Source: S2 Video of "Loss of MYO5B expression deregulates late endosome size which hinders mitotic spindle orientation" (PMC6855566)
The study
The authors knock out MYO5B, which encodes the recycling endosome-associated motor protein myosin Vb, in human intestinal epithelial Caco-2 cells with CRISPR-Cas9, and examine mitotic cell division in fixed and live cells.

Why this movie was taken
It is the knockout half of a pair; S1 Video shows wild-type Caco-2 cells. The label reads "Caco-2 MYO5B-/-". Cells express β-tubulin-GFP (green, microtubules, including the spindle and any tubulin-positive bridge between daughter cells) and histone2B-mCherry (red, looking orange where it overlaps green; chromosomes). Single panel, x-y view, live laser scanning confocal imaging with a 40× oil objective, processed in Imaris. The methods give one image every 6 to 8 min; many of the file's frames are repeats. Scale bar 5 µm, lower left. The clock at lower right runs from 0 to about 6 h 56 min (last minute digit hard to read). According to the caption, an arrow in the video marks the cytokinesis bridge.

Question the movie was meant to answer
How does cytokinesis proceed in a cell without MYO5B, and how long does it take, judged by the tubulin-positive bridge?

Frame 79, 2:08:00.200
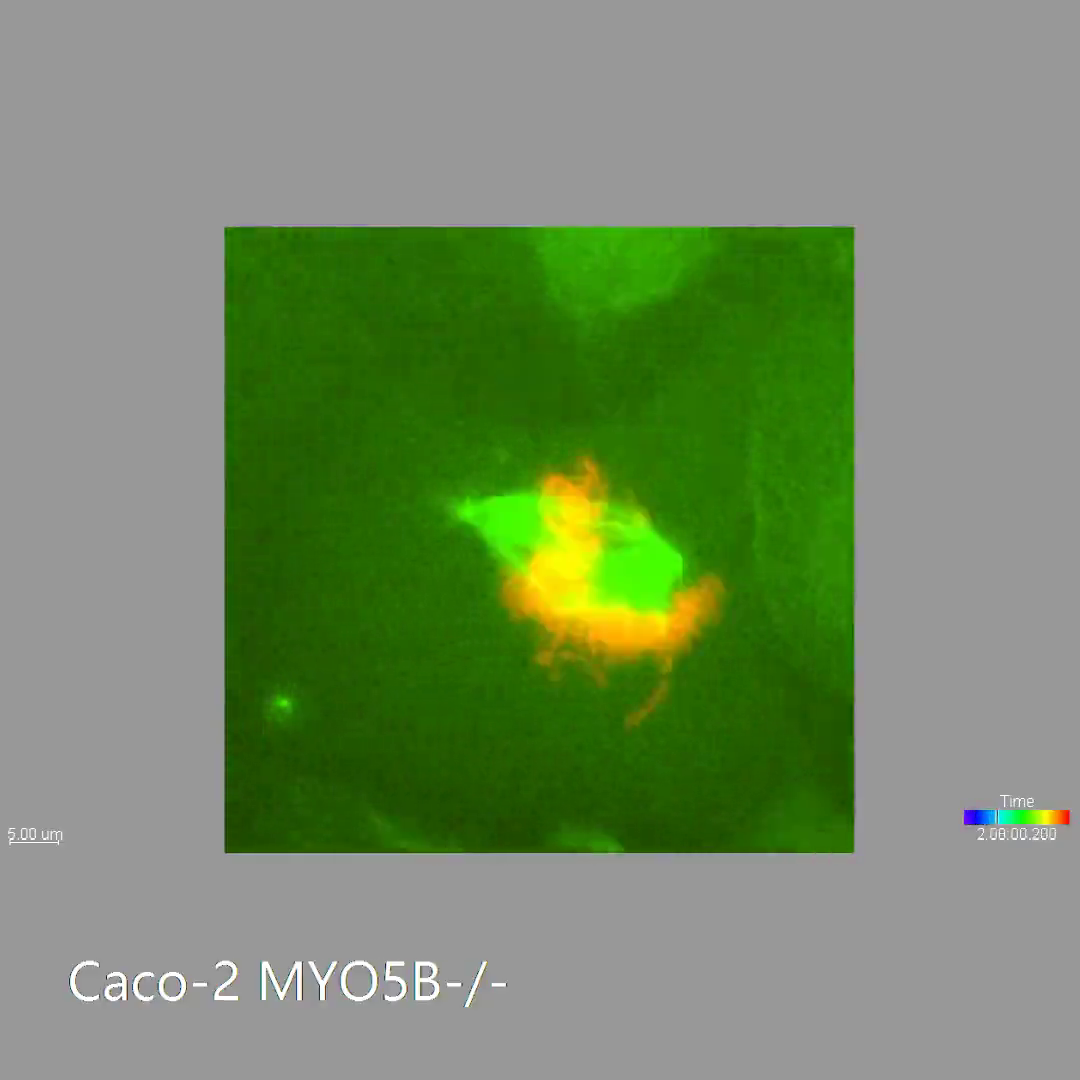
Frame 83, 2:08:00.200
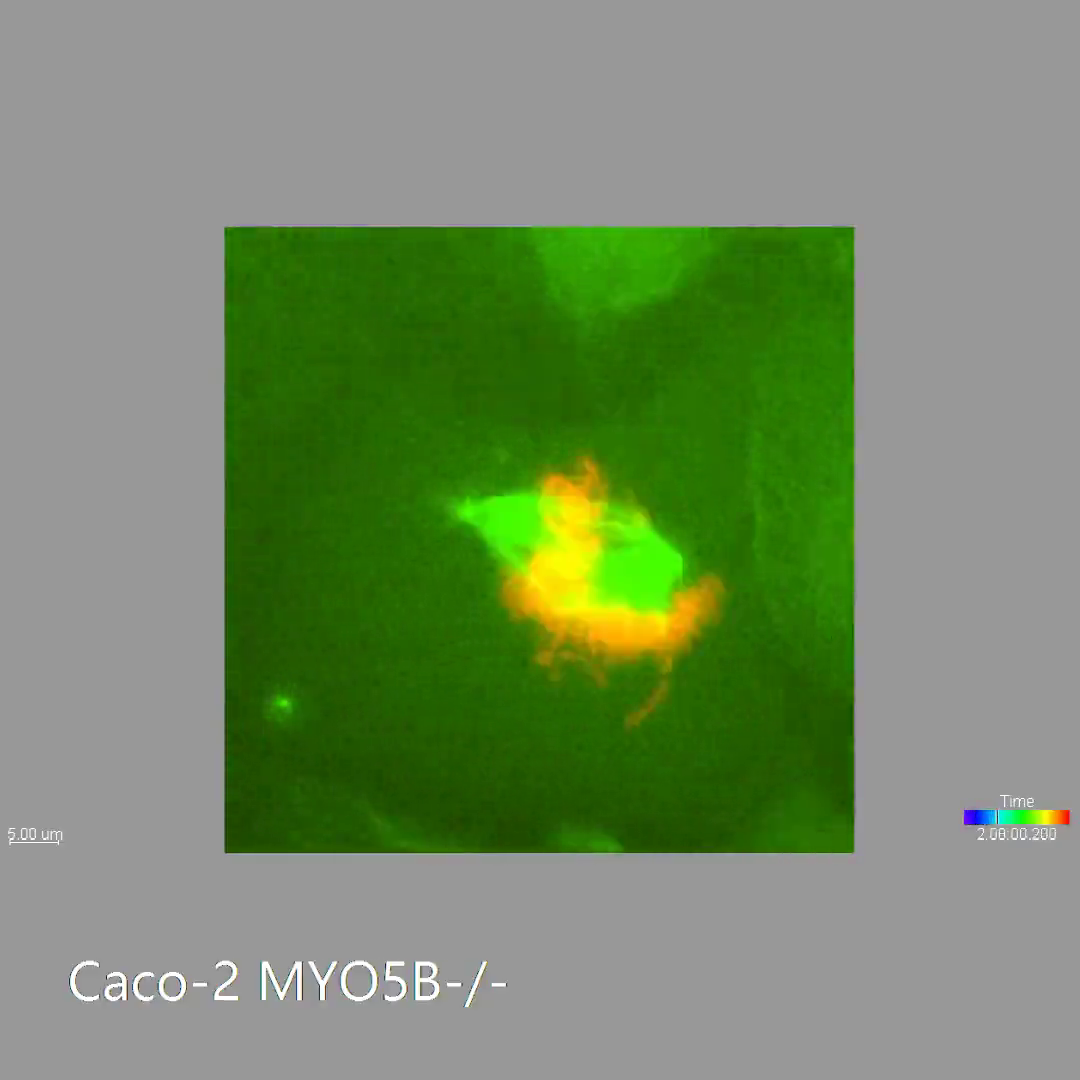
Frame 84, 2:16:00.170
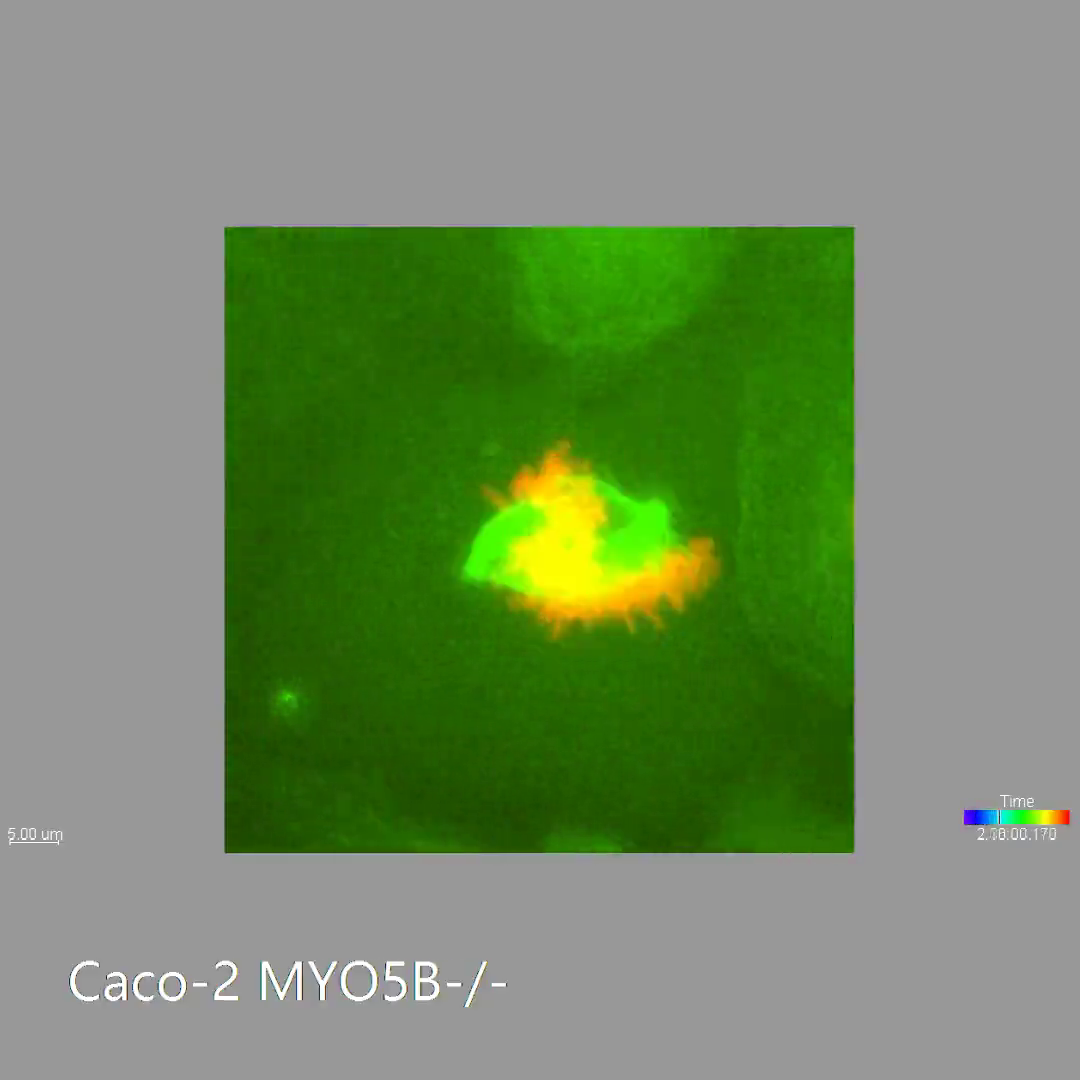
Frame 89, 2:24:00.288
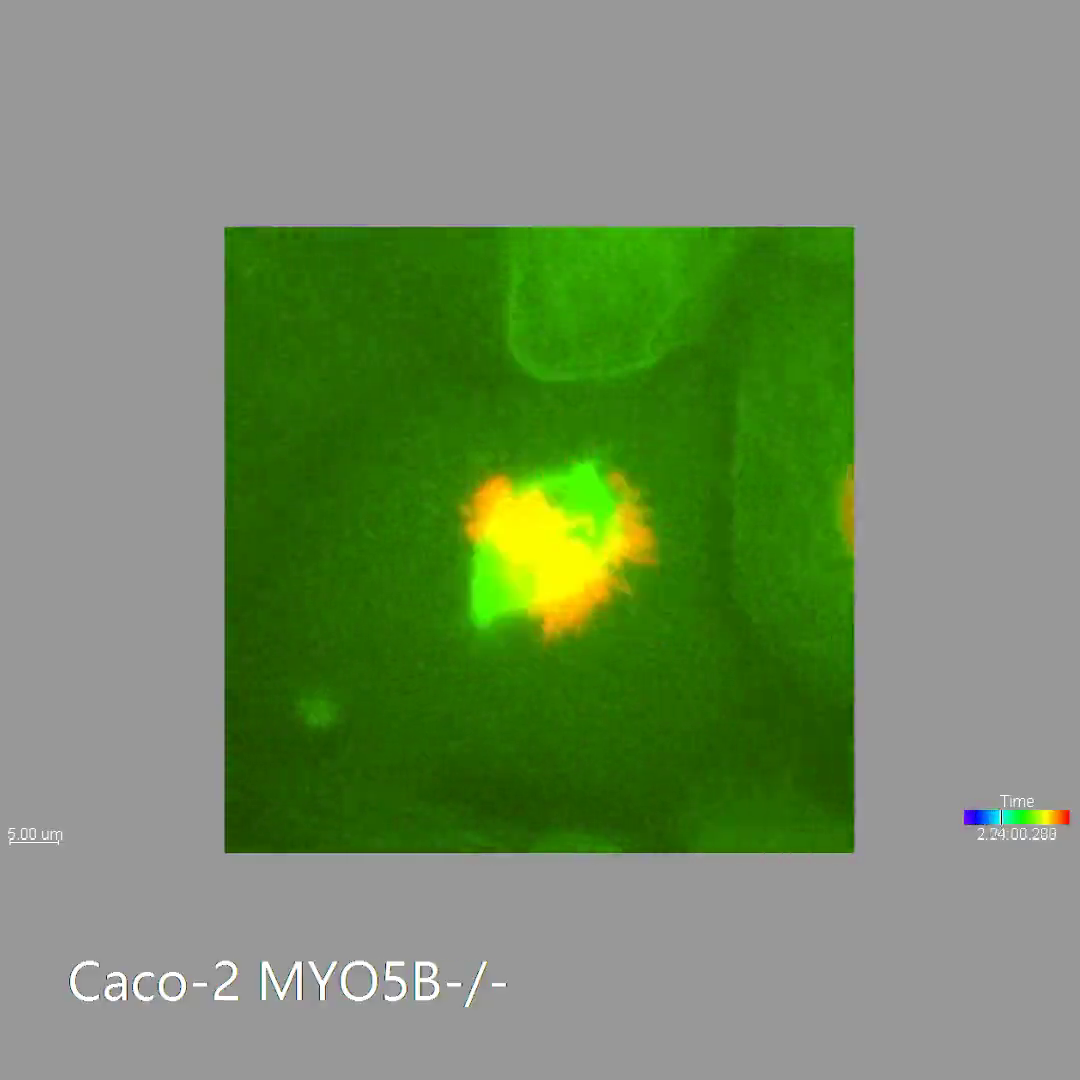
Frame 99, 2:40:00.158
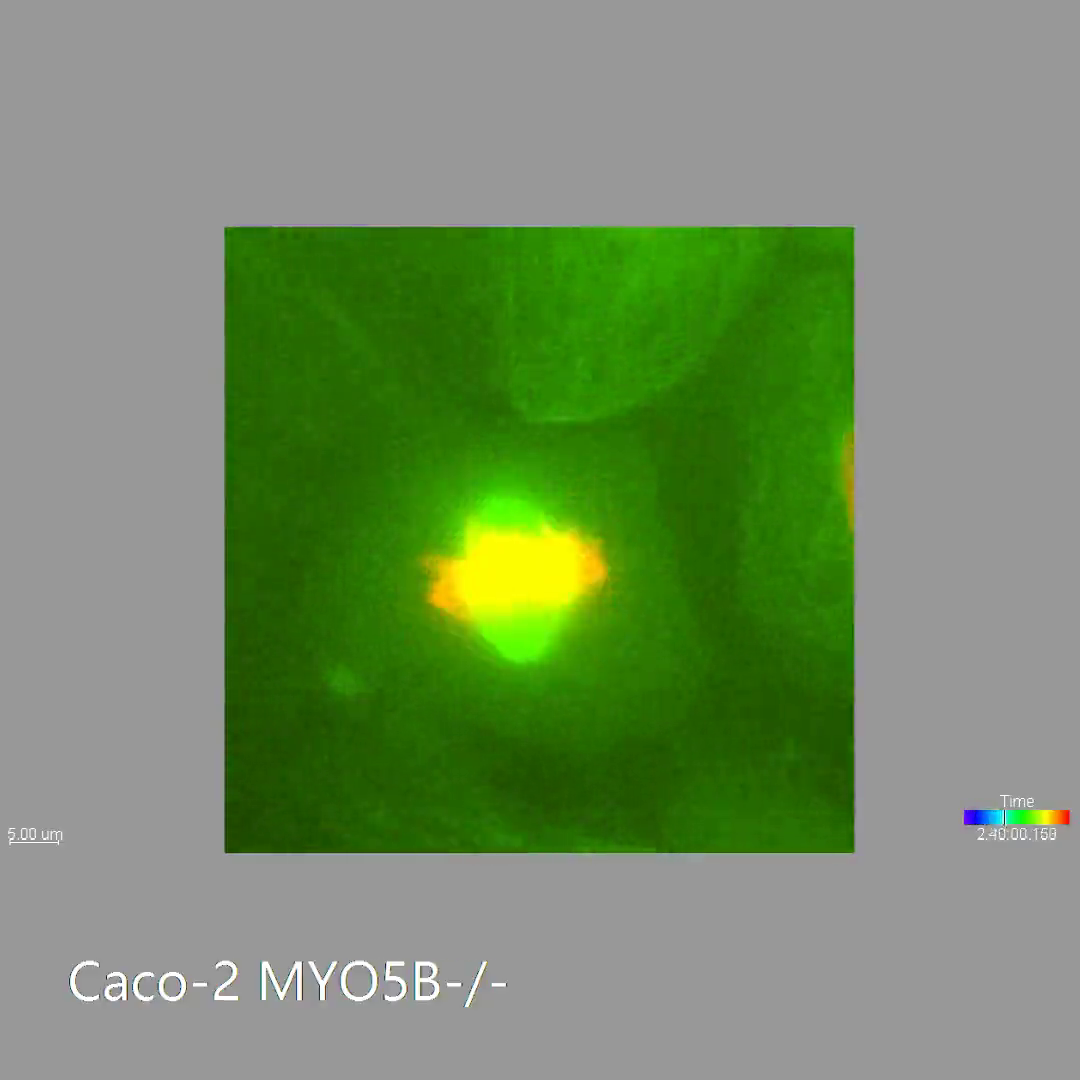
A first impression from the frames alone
Spindle makes a near half-turn in one direction, ends close to its starting axis with poles swapped, and stops at furrowing. Seen: followed in small steps, the pole axis turns about 160° the same way between 2:08 and 3:04. Steps are roughly 35-40° per 8 min at first, then about 10-20°. Because the turn is almost 180°, the division axis at 3:04 lies only about 20° from the axis at 2:08, with the poles exchanged. From 3:04 to 3:20 the axis hardly changes. Known: cortical dynein/LGN/NuMA and astral microtubules orient spindles, and cortical cues normally stop the rotation. Inference: the cell may have a preferred axis but weak anchoring until anaphase. Alternatively, uneven chromosome load or spindle tilt may bias the torque. The earlier notes give the rotation but not the return to nearly the same axis or the stop at furrowing. Another knockout cell and the wild-type companion each turned only about 20-25°, so this may be cell-to-cell variation.

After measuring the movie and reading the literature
Knockout cell's spindle makes one large half-turn
In one cell lacking myosin Vb, the machinery that separates chromosomes swung roughly 165 degrees in one direction before the chromosomes parted, ended close to the line it started on with its two ends exchanged, and then held still; whether the missing gene had anything to do with it is untested.

What could not be tested comes first. There is one wild-type movie, no depth, one image per 8 min, no label for the cortical motors and no bright field. Nothing here can say why the spindle turned or whether MYO5B loss matters.

What is seen: when this knockout cell divided, its spindle turned a long way in one direction. From 2:08 to 3:04 the pole axis moved about 165 degrees counter-clockwise on the screen, ending 15-18 degrees from its start with the ends exchanged. Other measures of the same images give 144 to 173. From 3:04 to 3:20 it stayed at 144-146 degrees and later drifted to 140. The turn was over at the first anaphase image, before the furrow.

The main risk with such sampling is confusing the poles. Through the three fast steps, image registration preferred the small turn over its opposite, clearly for the lopsided chromosomes and narrowly for tubulin. In one later step the chromosomes slightly preferred the flip, but that step is only about 10 degrees and the plate turns with the poles. The spindle is never end-on, though partial tilt is possible. Neighbours and a nearby bright dot did not revolve.

Timing makes the event less surprising. Some 90-110 degrees came before a metaphase plate existed. From plate to anaphase the cell turned only 40-55 degrees. Over that same window the wild-type cell turned about 24, another knockout about 30, and two vacuolated knockouts about 65 and 67-80, partly with reversals. This cell is third of five. The near half-turn is 1 of 5 cells, but early rotation was measured only here, because in three others the poles were stacked or end-on at first and in the fourth it was not measured.

The paper already reports rotation in these cells, scored only during metaphase, with values up to about 70 degrees. Fig 2B shows this cell too sparsely to reveal the turn. Rotation that settles before anaphase is described in Xenopus epithelium, and near-random early spindle angles that later become oriented in fly wing disc. What remains new is a large early one-way turn in one cell.

The best reading is a large example of ordinary spindle rotation. A retained preferred axis is possible, since the asters flanked the nucleus near the same line beforehand, but chance alone would return the axis this close about one time in five. Uneven chromosomes may have helped at first; turning continued after they aligned. No vacuole was identified, and none can be excluded. Scoring rotation from nuclear breakdown in many wild-type, knockout and rescued cells would settle it.

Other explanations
1. A retained preferred axis, weakly anchored until anaphase; about 15%. For: asters flank the nucleus near this line at about 1:44-2:00 (by eye); axis 140-146 degrees from 3:04 to frame 166. Against: one cell; about 20% chance coincidence; anaphase and cytokinesis hold any axis; cell outline and adhesions not visible.

2. Uneven chromosome load drives the turn; about 10%. For: fastest steps coincide with the one-sided mass. Against: 10-16 degree steps continue the same way after alignment. Untested.

3. A vacuole displaces a pole, as the paper proposes; about 7%. Against: none identified in this cell, but no bright field, so small or out-of-plane ones are not excluded.

4. Neighbour pushing or whole-cell/stage rotation; about 5%. Neighbours push in from top and right, but they and the bright dot do not revolve (by eye). Rotation of the cell's own cortex cannot be seen.

5. Pole swap or tilt artefact; about 3%. Chromosome registration favours small steps and the spindle is never end-on, but tubulin margins are only 0.02-0.04.

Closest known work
Nearest: PMC6855566, the source paper (opened): same cells, net metaphase rotation up to about 70 degrees, larger with vacuoles. Left as new: only the prometaphase part and cumulative one-way turn in one cell.

PMC5839792 (opened, passages): Xenopus epithelium, citing Larson and Bement 2017; metaphase spindles rotate slowly to the long cell axis, oscillate, then anaphase. Same: rotation then a settled axis. Differs: no near half-turn with poles exchanged in the passages read.

PMC6599018 (opened, passages): HeLa cells lacking TYRO3 have excess cortical NuMA/dynein and extensive metaphase oscillations; controls move minimally. Differs: oscillation, not a one-way turn.

PMC4958339 (opened, passages): fly wing disc spindle angles near random at the start of prometaphase, oriented about halfway to anaphase. Same: early reorientation.

PMC6320846 (opened, passages): "rotation" in drug-treated HeLa is tilt out of the optical plane.

PMC151436 (Haydar 2003): tried, not available; known here only by title. Older work on rotating spindles may already hold the same case.

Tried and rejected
Claim in my first draft that the turn was at least twice any companion's: withdrawn, since S4's cumulative turn is about 95 degrees. Red-channel shape as axis before 2:32: rejected, no plate yet. Lobe detection in main anaphase gives 176-180 degrees because it picks up the central spindle; chromosome masses used. S3 lobes contaminated by bright neighbours; plate normal used. Wild-type frame 63 plate normal of 141 not used (no plate yet); counting it would give about 50 degrees for that cell. Chromosome registration for 2:08-2:16 gave 15 degrees, tubulin 30, lobes 27, long diameter 45: first step uncertain. Registration for 2:00-2:08 inconsistent (chromosomes +12, tubulin -180 or -6), so no rotation is claimed there. Scale bar not recovered; distances in pixels. HeLa drug "rotation" is tilt, not a match.

